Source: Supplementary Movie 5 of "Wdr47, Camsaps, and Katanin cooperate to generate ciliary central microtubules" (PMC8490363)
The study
The authors culture multiciliated mouse ependymal cells and ask how the central pair of microtubules inside motile cilia forms, testing the proteins Wdr47, Camsaps and the microtubule-severing enzyme Katanin.

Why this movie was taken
It is part of the test of Katanin's severing activity. Wild-type cells were infected with lentivirus at day -1 and day 2 relative to serum starvation (day 0, which induces multiciliation) and filmed live at day 10. Three panels, left to right: Centrin1-GFP (negative control), GFP-p60 (the Katanin p60 subunit), and GFP-p60 K257A (a point mutant described as a dominant inhibitor). The opening view is greyscale GFP fluorescence, showing which cells express the tagged protein; the later view is greyscale transmitted light of the same fields, showing the multicilia. Cyan arrowheads mark GFP-positive cells. Filmed at 140 frames per second, played back at 10; a clock in ms is printed on the transmitted-light frames (693 ms at the end). No scale given.

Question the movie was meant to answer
How do the cilia move in cells expressing each of the three proteins?

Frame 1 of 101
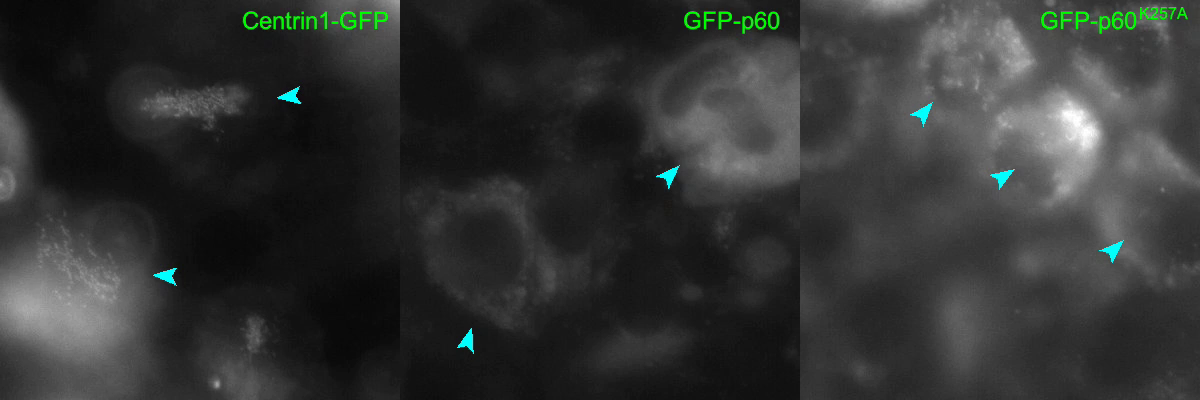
Ependymal cells line the brain ventricles and move cerebrospinal fluid with tufts of motile cilia, each growing from a basal body docked at the apical surface. In a typical 9+2 cilium, dynein arms slide nine outer doublets against one another, and the central pair helps regulate them so that the cilium bends back and forth roughly in one plane. The central pair has no basal body template of its own, so its microtubules must arise some other way. Katanin, an ATPase whose catalytic subunit is p60, cuts microtubules and might supply or trim such seeds. The experiment asks whether extra p60, or the inhibitory K257A mutant (probably defective in ATP use), changes ciliary beating.

This view reports expression only. Centrin1-GFP marks dense patches of fine puncta in the control cells, as expected for clustered basal bodies of cells that have already multiciliated. GFP-p60 fills the cytoplasm around a dark, rounded area, probably the nucleus, with faint granules and very different levels in the two marked cells. K257A is also cytoplasmic, granular in one cell and strongly concentrated at one side of another, possibly near the basal bodies, though out-of-focus cell thickness could contribute. Cilia are not visible yet, so their motion remains open.

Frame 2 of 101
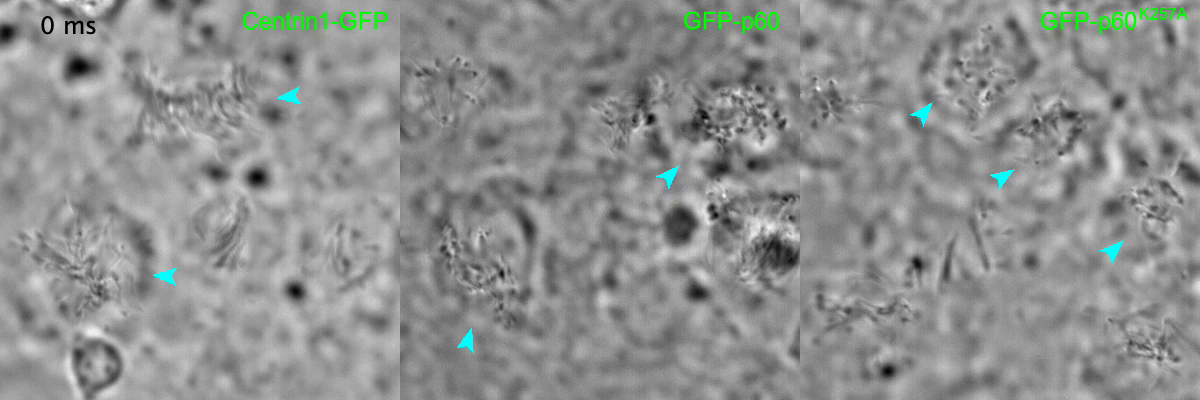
Cells in all three groups have built multicilia, so neither extra p60 nor K257A stopped the marked cells from growing them. The view has switched to transmitted light at 0 ms, so the difference from the last frame is one of contrast and not a cellular event. In other systems, outer doublets can assemble without a central pair, so having cilia says nothing about whether the pair inside is intact.

The control tufts show many slender, partly aligned shafts above the Centrin1-GFP patches, as expected if those mark basal bodies. Marked p60 and K257A cells show more dark dots and short segments, probably cilia pointing toward the viewer, though tilt, focus or beat phase could explain this. In the K257A cell with lopsided GFP, the tuft partly overlaps the bright side, making enrichment near the ciliary base plausible but unproven. Unmarked ciliated neighbours offer an internal comparison. One instant cannot reveal beating.

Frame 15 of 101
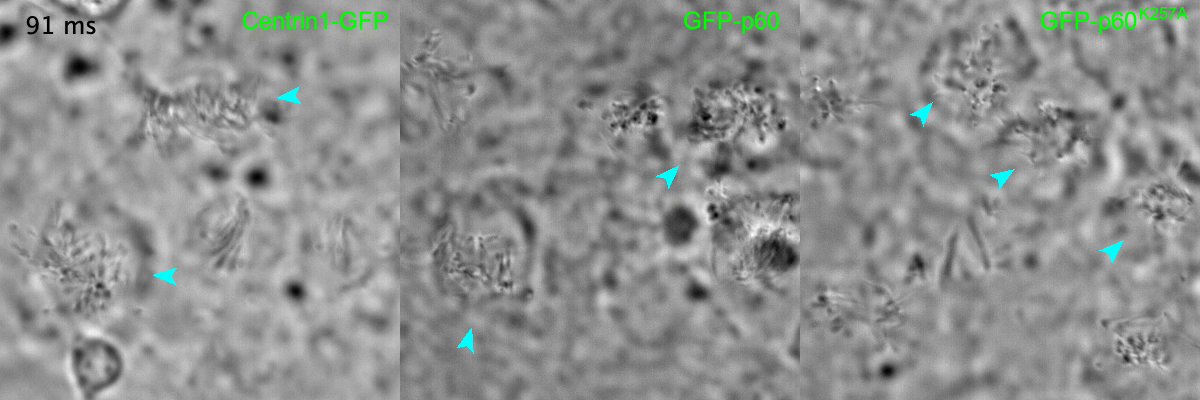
Cilia in all three groups are beating, so neither p60 nor K257A has abolished dynein-driven bending. The clearest cycle is in an unmarked neighbour in the control group: its aligned shafts become a cluster of dots by about 28-63 ms, then lie down again in nearly their starting posture by 77-91 ms. The cilia probably rise toward the viewer and return, roughly 11-13 times per second. The upper Centrin1-GFP tuft alternates between two tilts, seemingly faster and with its shafts leaning together, as expected for a shared back-and-forth stroke.

The upper p60 and upper K257A tufts both stay largely dotted, probably because upright cilia show mainly their tips, but the tips move differently. A cilium at the outer edge of the upper p60 tuft slides one way, shows a short shaft by 49-63 ms and retraces its path by 91 ms, a small back-and-forth stroke. At one border of the upper K257A tuft a tip goes right round a loop instead, clockwise as viewed, and is back at its start by about 84 ms. Mouse cilia that lose the central pair change from whip-like to rotatory beating (PMC12979858), so the loop fits such a defect, though one tip cannot establish it.

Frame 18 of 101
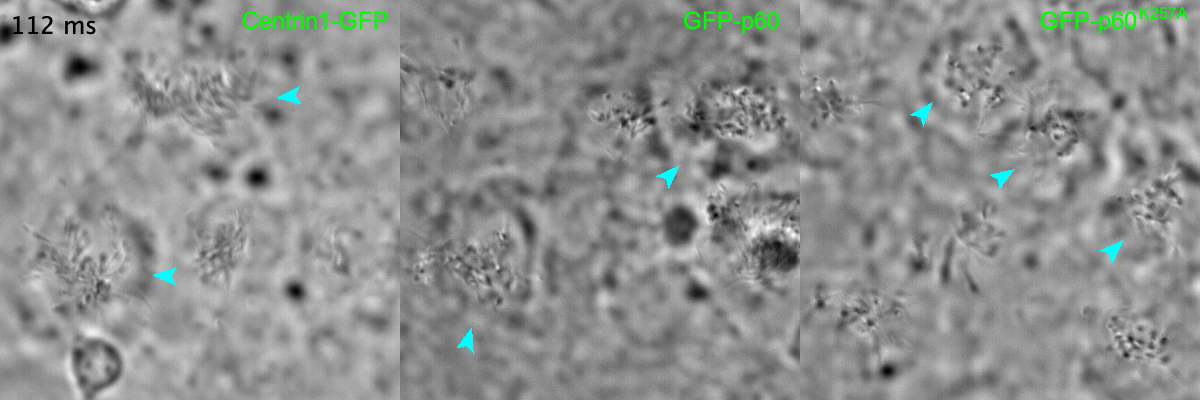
The unmarked control neighbour starts a second cycle: its long parallel shafts of 91 ms shorten progressively until they are mostly dots and short segments by 112 ms. That repeats the change seen by about 28 ms, roughly 80 ms earlier, and supports the estimate of about 12 beats per second. Because the whole tuft changes together, its cilia are probably coupled through the surrounding fluid. The upper Centrin1-GFP tuft is quicker, standing its shafts up near 98 ms and leaning them in a shared slant by 112 ms, as in a coordinated stroke.

The edge cilium of the upper p60 tuft reaches one end of its path near 98 ms and begins to reverse, so these dots make strokes and do not merely reshuffle. The lower p60 tuft goes from short segments through curved shafts to a looser dotted cluster. The circling tip of the upper K257A tuft enters a second lap in the same sense, rounding its loop to the lower flank by 112 ms. The middle K257A tuft gathers into a compact, ring-like group, but this is an arrangement of many cilia and not the path of one. Some unmarked tufts in these two groups are dotted too, so dots alone cannot indicate a protein effect.

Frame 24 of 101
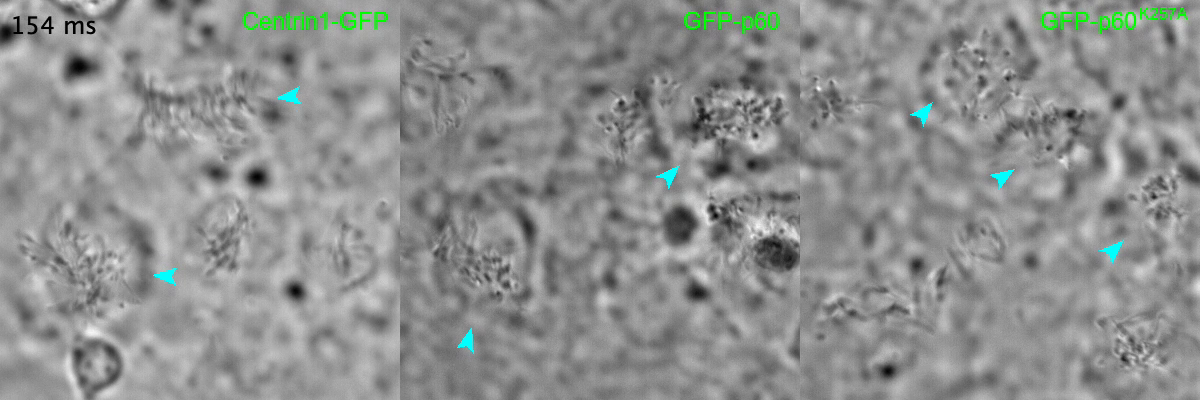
Planar-looking strokes continue in the control cells, and an unmarked cell beside the K257A cells now shows a similar change. The upper Centrin1-GFP tuft keeps its cilia leaning together as long slanted shafts near 119-126 ms, steepens them by 133 ms, then draws them into a short, comb-like row by 154 ms. Neighbouring dyneins are probably bending many cilia through nearly the same phase. The slower unmarked control tuft stays mostly dotted until about 140 ms, then shows slanted segments again, as expected for its return.

The unmarked tuft at the lower left of the K257A group turns from dots at 112-119 ms into long, flattened shafts by 126-147 ms, so its earlier dots were a beat phase. The edge cilium of the upper p60 tuft travels back along its line to the opposite end by 147-154 ms, which supports a planar stroke by a standing cilium. The upper K257A tip instead keeps going one way, along the bottom of its loop at 126-133 ms and up the other flank by 147-154 ms, as a rotating cilium would. The middle K257A tuft opens from its ring into a broad spread, and the lower p60 tuft aligns briefly near 140 ms, so the marked cells still vary.

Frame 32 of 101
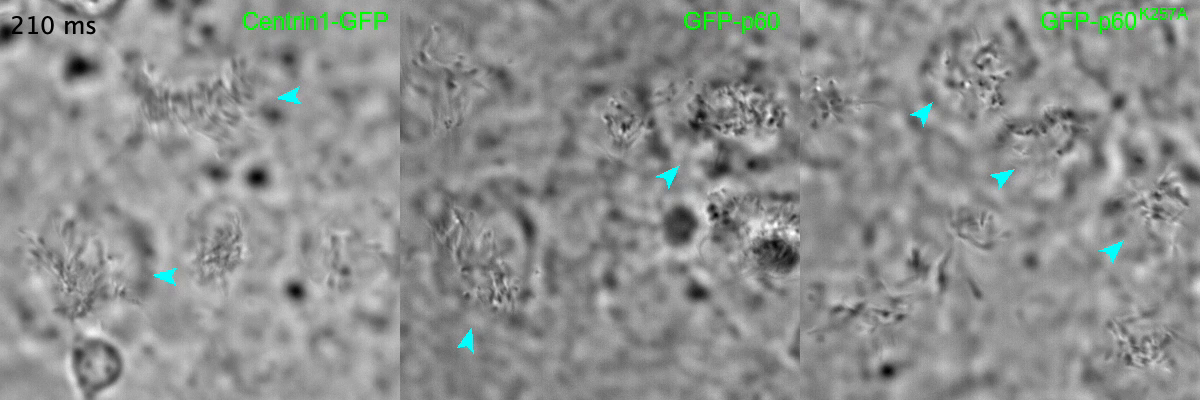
The control cilia keep a steady rhythm, as expected when dynein activity switches regularly between opposite sides of the axoneme. The unmarked control tuft lays its shafts parallel at 161-182 ms and returns to dots and short segments by 203-210 ms. It was last flattened at 77-91 ms, so a third cycle again fits about 12 beats per second. The upper Centrin1-GFP tuft goes from comb to long shared slant (175-182 ms) and back to comb by 189-203 ms. Its previous slant was at 119-126 ms, giving roughly 18 beats per second, so tempo differs between cells without p60 constructs.

Unmarked tufts beside the K257A cells also alternate between shafts and dots, the lower-left one returning to dots near 175-189 ms. The upper p60 tuft remains dotted, while its edge cilium finishes a full return stroke near 189 ms, about 90 ms after its last turn there, or some 11 per second. The upper K257A dots start scattered and gather toward one side by 189-210 ms. Among them the circling tip closes a second lap by about 161 ms and is well into a third by 210 ms, still in one direction, so at least this cilium appears to rotate about 12 times per second.

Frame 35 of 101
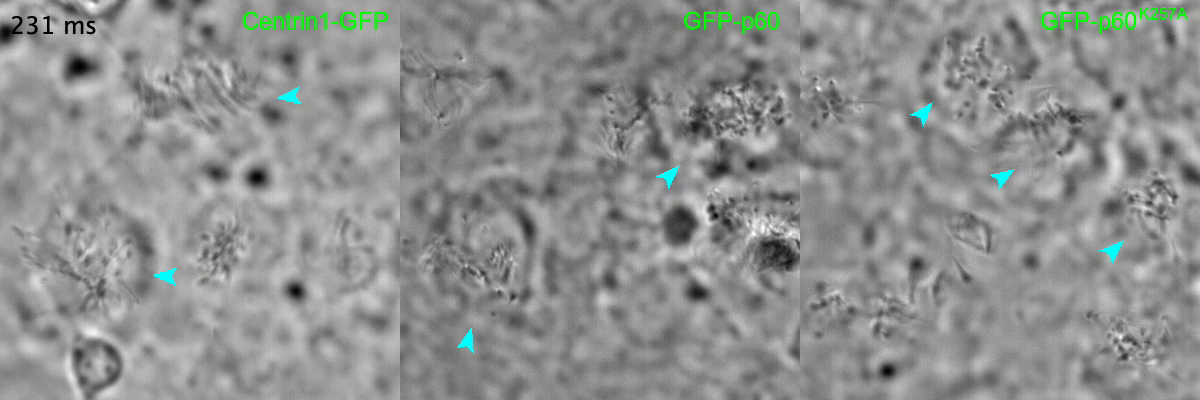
The control cilia start another shared stroke, their dyneins probably switching sides in near unison across each cell. The upper Centrin1-GFP tuft goes from its comb at 210 ms to long, parallel, slanted shafts by 224-231 ms. Its last slant was at 175-182 ms, so the cycle took about 50 ms, again close to 18-20 beats per second. The slower unmarked neighbour stays in its dotted phase, as its 12-per-second rhythm predicts.

The edge cilium of the upper p60 tuft reaches the far end of its stroke by 224-231 ms, and an unmarked tuft beside it stretches into shafts by 217-224 ms. The lower p60 tuft sweeps from long shafts into a low, uneven band. In the upper K257A tuft the circling tip runs along the bottom of its loop and starts up the other flank by 231 ms. The right-hand marked tuft closes into a ring-like cluster by 217 ms, repeating its arrangement of 112 ms, so this cell has a slow shared rhythm of about 9 per second. An unmarked tuft nearby also forms a closed outline, so such group rings, unlike the path of a single tip, do not demonstrate rotary beating.

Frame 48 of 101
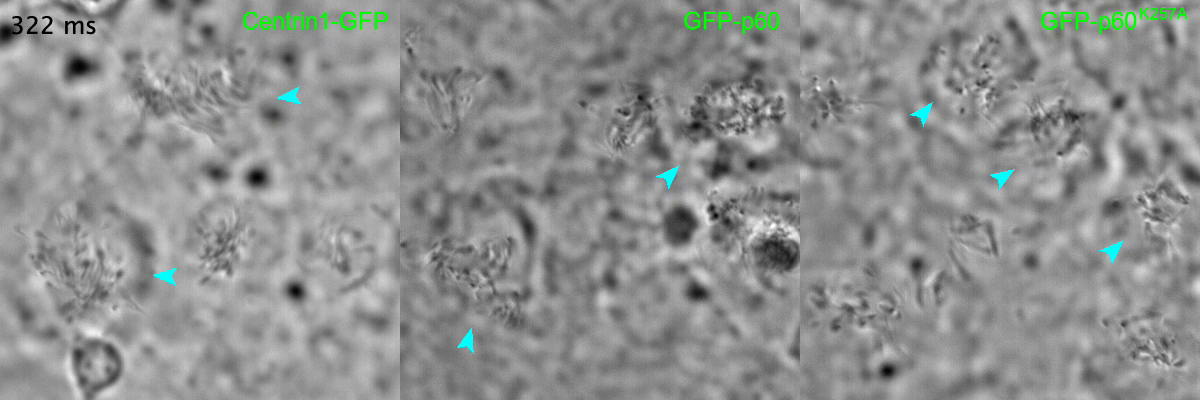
Beating cilia repeat their strokes at each cell's own tempo. The upper Centrin1-GFP tuft leans into a shared slant near 231, 273 and 322 ms with combs between, about 19-20 beats per second. The unmarked control neighbour lies down at 245-273 ms and is dotted by 294-308 ms, keeping its slower, roughly 12-per-second rhythm. Among the K257A cells, a sparse unmarked tuft opens its closed outline into separate shafts by 259-273 ms and restores it by 308 ms; that outline is therefore a recurring beat posture.

The lower p60 tuft is also periodic: its low band at 245 ms and looser dots at 259 ms recur at 308 and 322 ms, about 15 beats per second, so its cilia partly share a beat. The upper p60 tuft never lies down, but its edge cilium goes to one end of its line by 280 ms and is almost back at the other by 322 ms. In the upper K257A tuft the tip completes a third lap near 252 ms and is climbing toward the end of a fourth by 322 ms. Extra p60 therefore still allows reversing strokes, whereas a K257A cilium keeps circling.

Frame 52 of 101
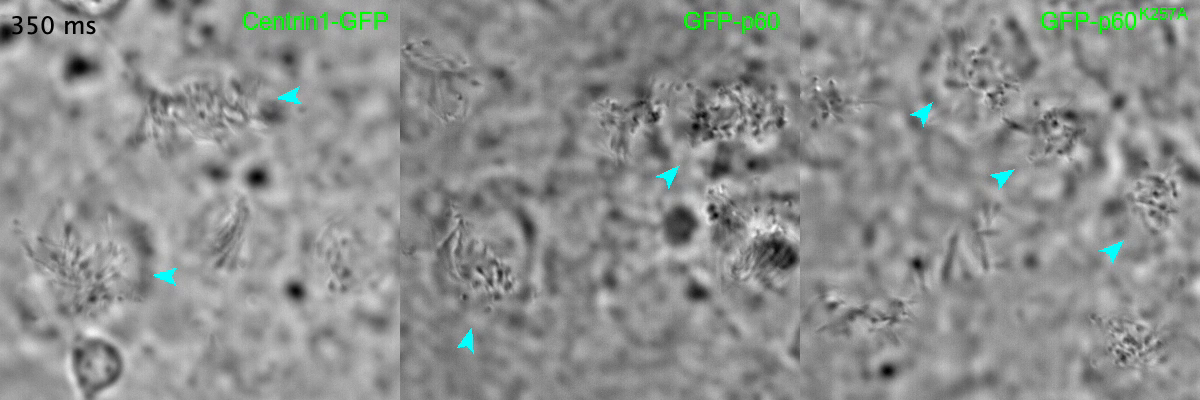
The unmarked control cilia enter another stroke, with their dyneins probably switching sides almost together. Their dots at 322 ms elongate by 329 ms and lie as a parallel sheaf at 336-350 ms. That posture was last held at 245-273 ms, so the 12-per-second rhythm persists. The sweep down takes only about 14 ms, while the flattened posture lasts longer, so angular speed varies within each beat. The upper Centrin1-GFP tuft holds its slant until about 336 ms, then steepens into its comb by 350 ms.

The sparse unmarked tuft among the K257A cells reopens its outline into separate shafts by 336-350 ms, about 85 ms after its last opening, fitting 11-12 beats per second. The lower p60 cilia gather from loose dots into curved shafts ending in dark dots, again a partly shared stroke. The edge cilium of the upper p60 tuft reverses near 329 ms and starts back along its line. The upper K257A tip passes the start of its loop at about 343 ms, closing a fourth lap without reversing. The right-hand K257A tuft becomes a compact dotted cluster.

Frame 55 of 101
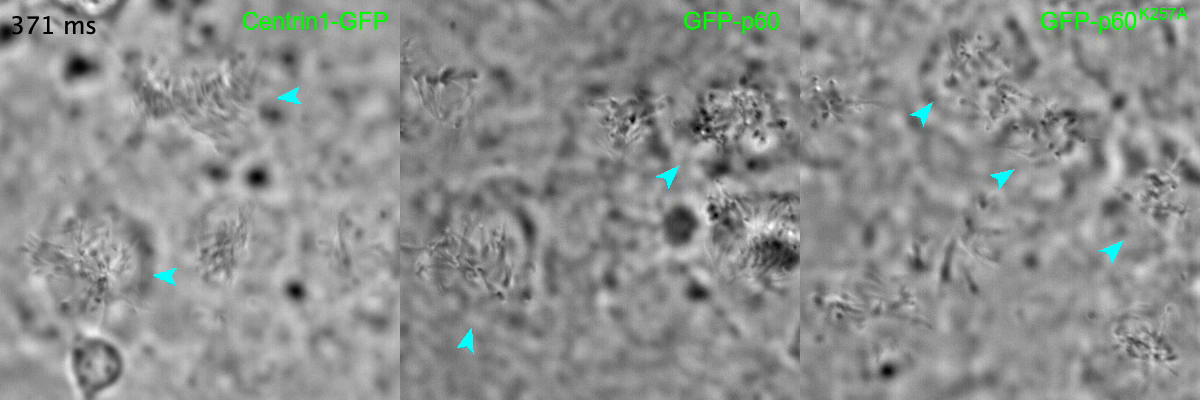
The unmarked control cilia leave their flattened posture together, probably as their dyneins switch sides and bend the shafts back up. The parallel sheaf persists through 357 ms, breaks into shorter segments by 364 ms and is mostly dots by 371 ms. The flattened phase thus ends about 80 ms after the previous one, keeping the 12-per-second rhythm. The upper Centrin1-GFP tuft passes from its steep comb at 350-357 ms to a shared slant by 371 ms, about 50 ms after the slant at 322 ms, so its faster, coordinated stroke also continues.

The lower p60 cilia unfold from curved shafts into a broad, uneven spread, which is compatible with their estimated 15-per-second beat but too disordered to confirm it. The edge cilium of the upper p60 tuft reaches the end of its line near 364 ms. The upper and right-hand K257A tufts loosen without a shared flattened phase, while the upper tuft's circling tip rounds the near flank of its loop in the same sense as before. The unmarked tuft below them turns from dots into short, leaning shafts.

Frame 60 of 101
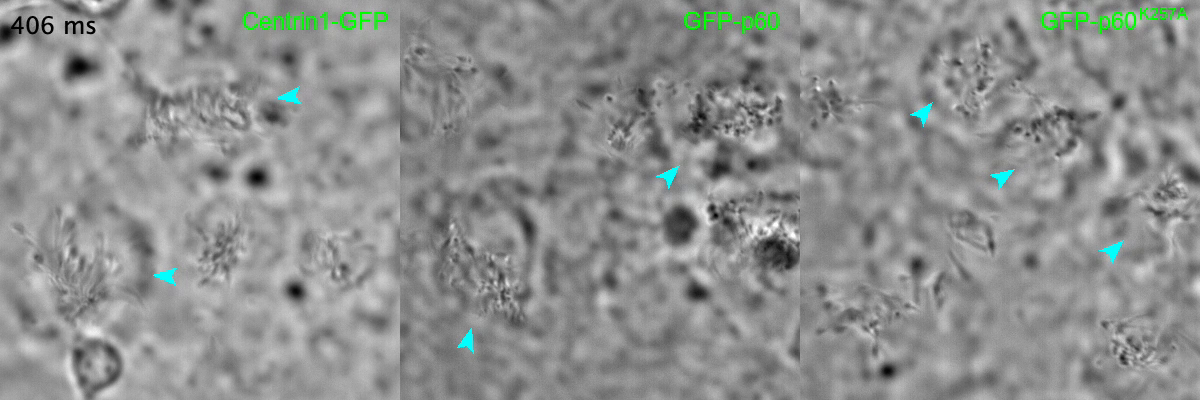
The control cilia complete another coordinated stroke, their dyneins probably switching sides together. The upper Centrin1-GFP tuft holds its shared slant to about 392 ms, then steepens through 399 ms into a compact comb by 406 ms. Its last comb was at 350-357 ms, so the roughly 20-per-second rhythm continues. The lower Centrin1-GFP tuft goes from a jumbled cluster at 371 ms to a fan of long shafts by 392-406 ms, so this second marked control cell also coordinates its cilia, though more loosely. The unmarked neighbour between strokes remains mostly dots and short segments, as its slower rhythm predicts.

Among the K257A cells, the sparse unmarked tuft fully closes its outline by 392-399 ms, some 85-90 ms after 308 ms, fitting 11-12 beats per second. The lower p60 cilia gather from a broad spread into a slanting band, indicating partly shared motion. The edge cilium of the upper p60 tuft slides back toward the opposite end of its line, while the upper K257A tip passes along the bottom of its loop and turns up the other flank.

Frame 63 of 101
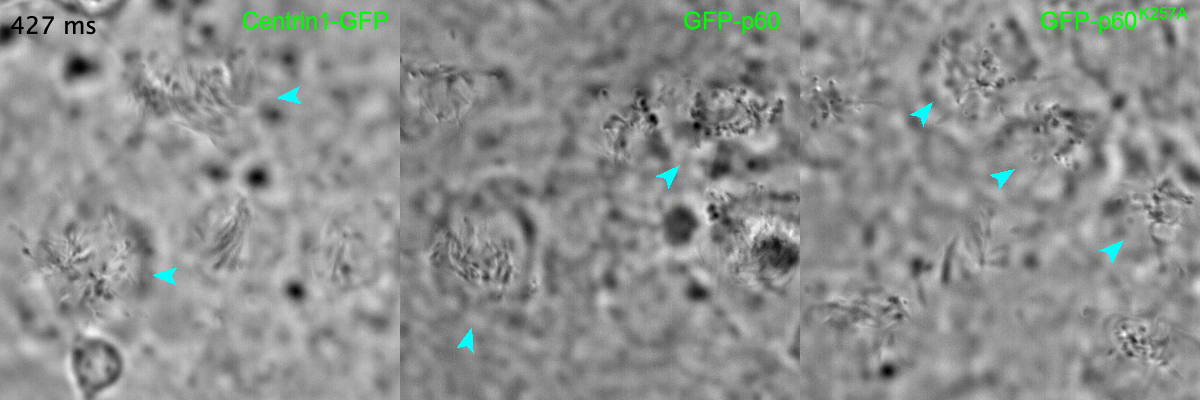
The unmarked control cilia begin another shared stroke, with dyneins across each cell probably switching sides almost together. The middle tuft is dots and short segments at 406-413 ms, then a parallel sheaf by 420-427 ms. It last lay down at about 336 ms, so the 12-per-second rhythm holds, and the sweep again takes only one or two frames. The upper Centrin1-GFP tuft swings from its comb into long slanted shafts by 420-427 ms, about 50 ms after its last slant began. The lower Centrin1-GFP fan shortens into scattered dots and segments, so dots are also one beat phase in a marked control cell.

The sparse unmarked tuft among the K257A cells opens into separate shafts by 420-427 ms, on its usual schedule. The lower p60 cilia go from a slanting band through dots to aligned, curved shafts, again partly together. The upper p60 tuft stays dotted, but its edge cilium turns back near 413 ms, as a planar stroke requires. The upper K257A tip closes a fifth lap by about 427 ms, some 84 ms after the last, so its rotation is steady.

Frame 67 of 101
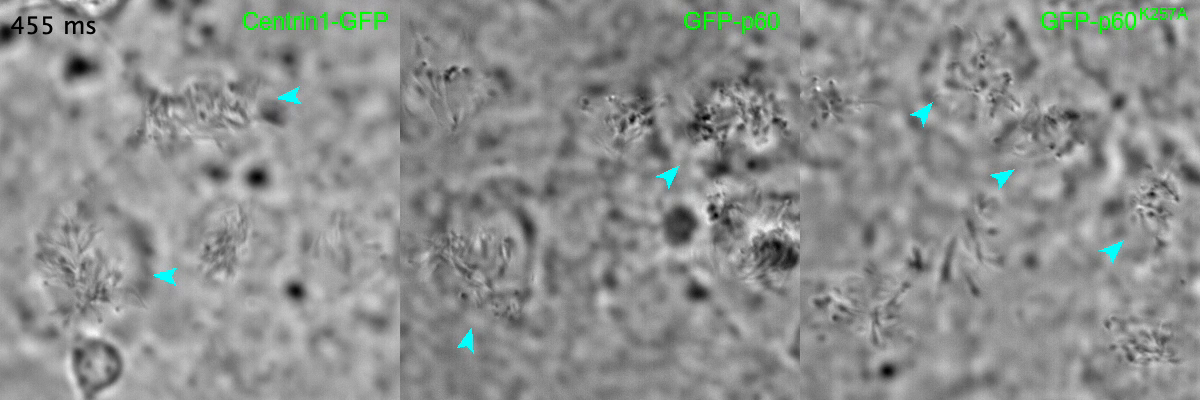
The unmarked control cilia rise out of their flattened posture, and this time the shafts visibly curve first. The parallel sheaf lasts through 441 ms, bows into arcs at 448 ms and becomes dots and short segments by 455 ms. A bend is probably travelling along each cilium as dynein activity switches sides, though the shafts' rotation toward the viewer could add to the curvature. The flattened phase ends about 84 ms after the last one, still about 12 beats per second. The upper Centrin1-GFP cilia hold their slant to 441 ms and form the comb by 455 ms, about 50 ms after the previous comb. The lower Centrin1-GFP dots lengthen into fanned shafts again.

The lower p60 cilia lose their curved alignment and spread unevenly by 441-455 ms. The edge cilium of the upper p60 tuft slides most of the way back along its line. The upper K257A tip fades at 434-441 ms, perhaps by leaving focus, and reappears farther round its loop by 455 ms. The unmarked lower-right tuft beside the K257A cells opens from a ring into a band.

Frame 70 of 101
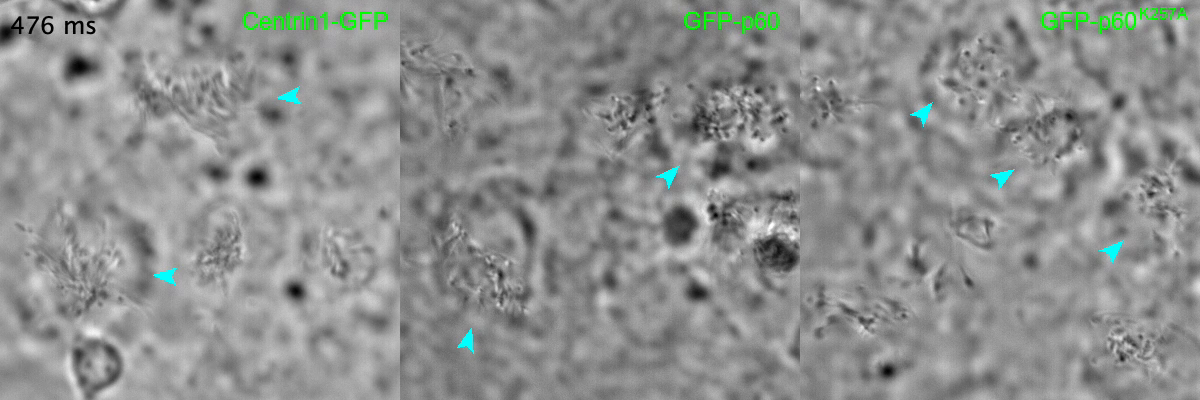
The control cilia begin another coordinated stroke, with dyneins in each cell probably switching sides together. The upper Centrin1-GFP tuft keeps its comb through 469 ms, then swings into long slanted shafts by 476 ms, about 50 ms after its last slant began, so its 20-per-second rhythm persists. The lower Centrin1-GFP cilia open from an upright plume into a wide fan. The slower unmarked tuft stays dotted between strokes, as its rhythm predicts.

The sparse unmarked tuft among the K257A cells starts closing its outline by 469-476 ms, on its 11-12-per-second schedule, and its lower-left unmarked neighbour flattens from dots into shafts. The lower p60 cilia gather from loose dots at 462 ms into a slanting band of curved shafts, and the upper p60 edge cilium reverses near 462 ms. The upper and middle K257A dots spread into open, ring-like arrangements, which are groups and not paths. Individual K257A paths are clearer: the upper tip rounds its loop again, and a tip in the right-hand tuft has gone once round an elongated loop in the same sense since about 364 ms. Rotation is therefore not confined to one K257A cell.

